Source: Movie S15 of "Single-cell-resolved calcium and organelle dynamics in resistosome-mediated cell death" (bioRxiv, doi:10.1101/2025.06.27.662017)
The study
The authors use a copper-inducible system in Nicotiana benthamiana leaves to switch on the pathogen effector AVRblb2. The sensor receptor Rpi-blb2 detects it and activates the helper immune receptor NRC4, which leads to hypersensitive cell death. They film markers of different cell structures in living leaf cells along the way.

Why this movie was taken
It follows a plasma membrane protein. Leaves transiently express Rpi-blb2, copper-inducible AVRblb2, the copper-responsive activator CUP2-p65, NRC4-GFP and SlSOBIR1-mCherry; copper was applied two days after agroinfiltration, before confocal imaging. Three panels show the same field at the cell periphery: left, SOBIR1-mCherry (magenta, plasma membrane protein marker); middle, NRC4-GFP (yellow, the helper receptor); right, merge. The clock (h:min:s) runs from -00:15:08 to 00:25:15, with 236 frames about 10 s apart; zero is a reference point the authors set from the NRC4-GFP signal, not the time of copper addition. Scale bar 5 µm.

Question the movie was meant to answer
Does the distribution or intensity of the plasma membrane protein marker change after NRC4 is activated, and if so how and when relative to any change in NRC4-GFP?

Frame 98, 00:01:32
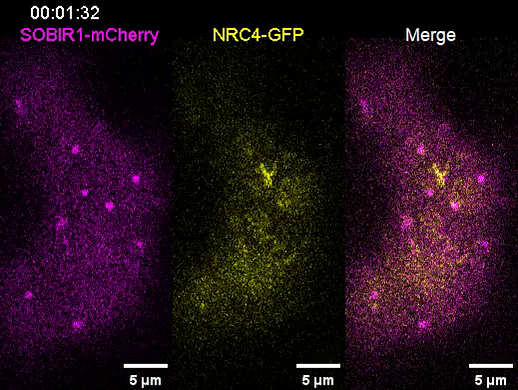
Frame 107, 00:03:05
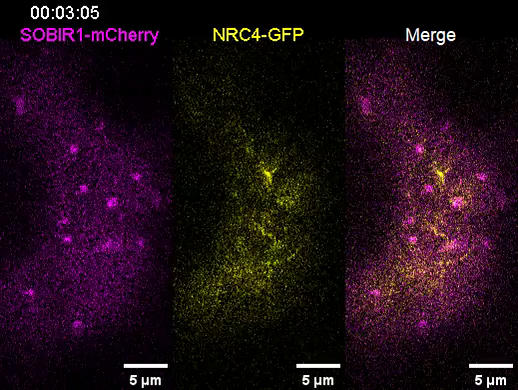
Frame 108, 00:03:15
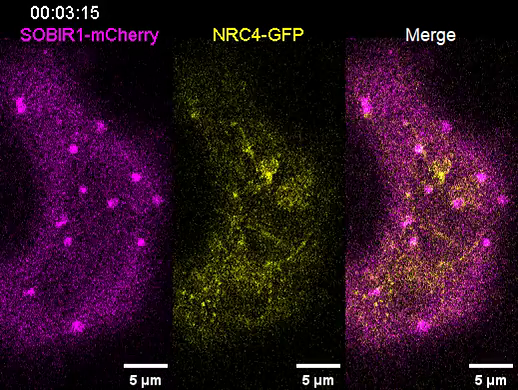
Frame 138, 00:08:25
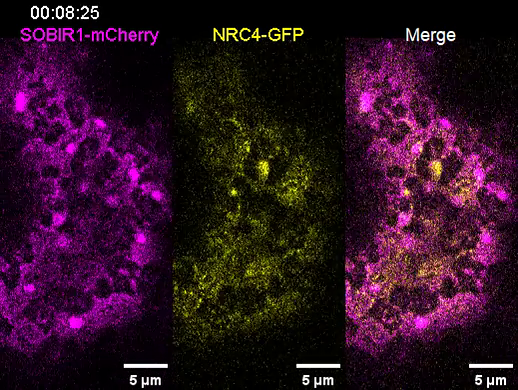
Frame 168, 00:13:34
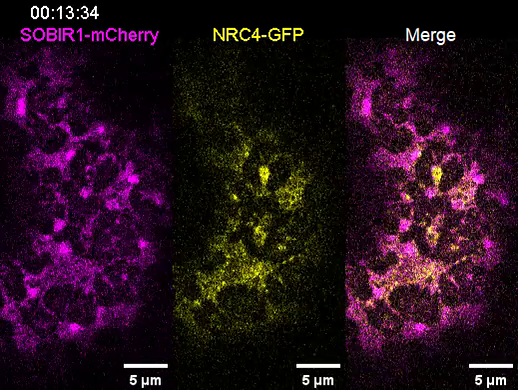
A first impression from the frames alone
Static SOBIR1 spots appear just before visible NRC4 clustering and later sit where the broken membrane stays anchored. Seen: SOBIR1 changes from an even sheet to a set of small spots. The first are faint at about -01:02, before the NRC4 focus at -00:11, and they are clear by 01:01. They hold position across focus changes (frames 95-128). After the sheet opens into a mesh, many matching spots lie at island corners and strand ends (frames 138-192). About half carry a small local excess of NRC4, but they stay apart from the brightest NRC4 structure. Known: SOBIR1 can enter static membrane microdomains after elicitation, and plasmolysed cells keep membrane-wall tethers. Inference: a pre-patterned set of membrane-wall or ER-membrane contact sites becomes visible early in activation and then decides where membrane resists detachment. Stalled endosomes are the main alternative. The sheet dims as the spots appear, so some may be unmasked rather than new.

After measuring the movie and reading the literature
Fixed SOBIR1 spots persist but predict no tears
In one plant cell filmed as immune cell death began, a membrane receptor marker gathered into twelve stationary spots that lasted nearly until collapse, but the torn-looking network that formed later did not follow those spots in a measurable way, and whether they are arrested vesicles or membrane clusters is untested.

The anchor idea comes first because it failed. In the one cell filmed, mesh immediately beside the twelve spots is commoner than at random places in the cell, but not significantly commoner than beside random points on the mesh. Farther out there is no excess, and spots are no nearer to nodes or strand ends. A modest effect could be missed with twelve spots. Wall attachment was not visible or tested.

What is seen is clear. When NRC4 is activated, SOBIR1 goes from an even sheet to small spots. Twelve were selected because they lasted. The pattern is at chance until frames 80-82, touches the top of the null at 81-83 and is far above it by 83-85. Nine of twelve are present by about -00:52. All twelve move mainly with shared drift and remain visible at frame 185, within the mesh. They appear while the sheet is still bright and stay through refocusing, so dimming alone is unlikely.

The lead over NRC4 is not secure. The conspicuous NRC4 focus emerges at frame 88, but another emerges at 84-85, in a dimmer channel. About seven of twelve spots carry excess NRC4; five carry little or none. The brightest NRC4 focus has no SOBIR1.

What the spots are is untested. Arrested vesicles lead narrowly. Faint specks change place beforehand: none of about ten in frames 51-60 recurs ten seconds later. Yet a few in other windows do recur, they are sparser and smaller than the fixed spots, and a block-shuffled null yields half as many. Endosomes in S7 and Golgi in S8 freeze, but S7 endosomes do so two to three minutes before NRC4 puncta, earlier than these spots appear. Spots also brighten after fixing, which favours new membrane microdomains, a close rival. SOBIR1 is known to do both after an elicitor (PMC8442688). ER fragments look denser and form at zero.

The source paper already reports these spots as microdomains that 'resolved into' a mesh; both its PDFs were searched. Left over, for one cell, is that the spots start slightly before the stated time, do not move, and persist in the mesh. None of four other movies opened carries SOBIR1, so repetition is unknown. SOBIR1 imaged with ARA7 and a second membrane protein, in fast z-stacks, with an NRC4 L9E control, would decide.

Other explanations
1. New static plasma-membrane microdomains, the authors' reading (about 35%, a close rival). For: NbSOBIR1-mCherry microdomains (0.4-0.8 um) become more numerous, larger and more static after ParA1; spots brighten while the sheet dims; FM4-64 stays even. Against: moving specks beforehand. Test needed: SOBIR1 with ARA7 and a second membrane protein; cannot be run here.
2. ER-membrane contacts or ER fragments (about 12%). For: ER becomes static dots around zero (Fig. 6A); SOBIR1 microdomain dynamics are coupled to ER. Against: ER dots about 9.3 vs 3.4 spots per 100 um2 (different cells, magnifications and thresholds), and the ER mesh is lost at zero, not before.
3. Membrane-wall anchors that set the later mesh (about 4%). For: 12 of 12 persist in the mesh; near-rim excess over random cell positions. Against: no excess over on-island points, none in the far ring, none at nodes. No wall stain; detachment not resolved.
4. Unmasking by dimming or focus only (about 4%). Against: onset while the sheet is still bright and persistence through refocusing. Not fully excluded, because single-frame recall before onset is about 60%.
5. Crosstalk: unlikely.

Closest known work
Nearest: PMC8442688 (opened; Li et al. 2021, also the cited source of the SlSOBIR1-mCherry plasmid). Same: SOBIR1-mCherry in N. benthamiana, 0.4-0.8 um microdomains that become more static after stimulation; it says SlSOBIR1 moves to endosomes after ParA1. Differs: elicitor instead of resistosome, no mesh or collapse. Left as new after it and the source paper: in one cell, spots start slightly before the authors' zero and stay put inside the mesh.
PMC5853952 (opened): Hechtian strands and reticulum stay at the wall after plasmolysis; osmotic, no receptor spots.
PMC6637861 (opened): endosome and puncta terms gave only reference-list text.
PMC4860783 (abstract only): plant endosomes associate with ER.

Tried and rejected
Anchor or corner rule: not supported, with low power in the far ring. Secure lead over NRC4: not established. Unmasking by dimming alone: disfavoured. Crosstalk: disfavoured. ER fragments: disfavoured. Early specks as noise: not fully rejected; block-shuffled null is half the observed rate. Not runnable: marker co-localisation, z-position, no-activation control, second SOBIR1 cell.

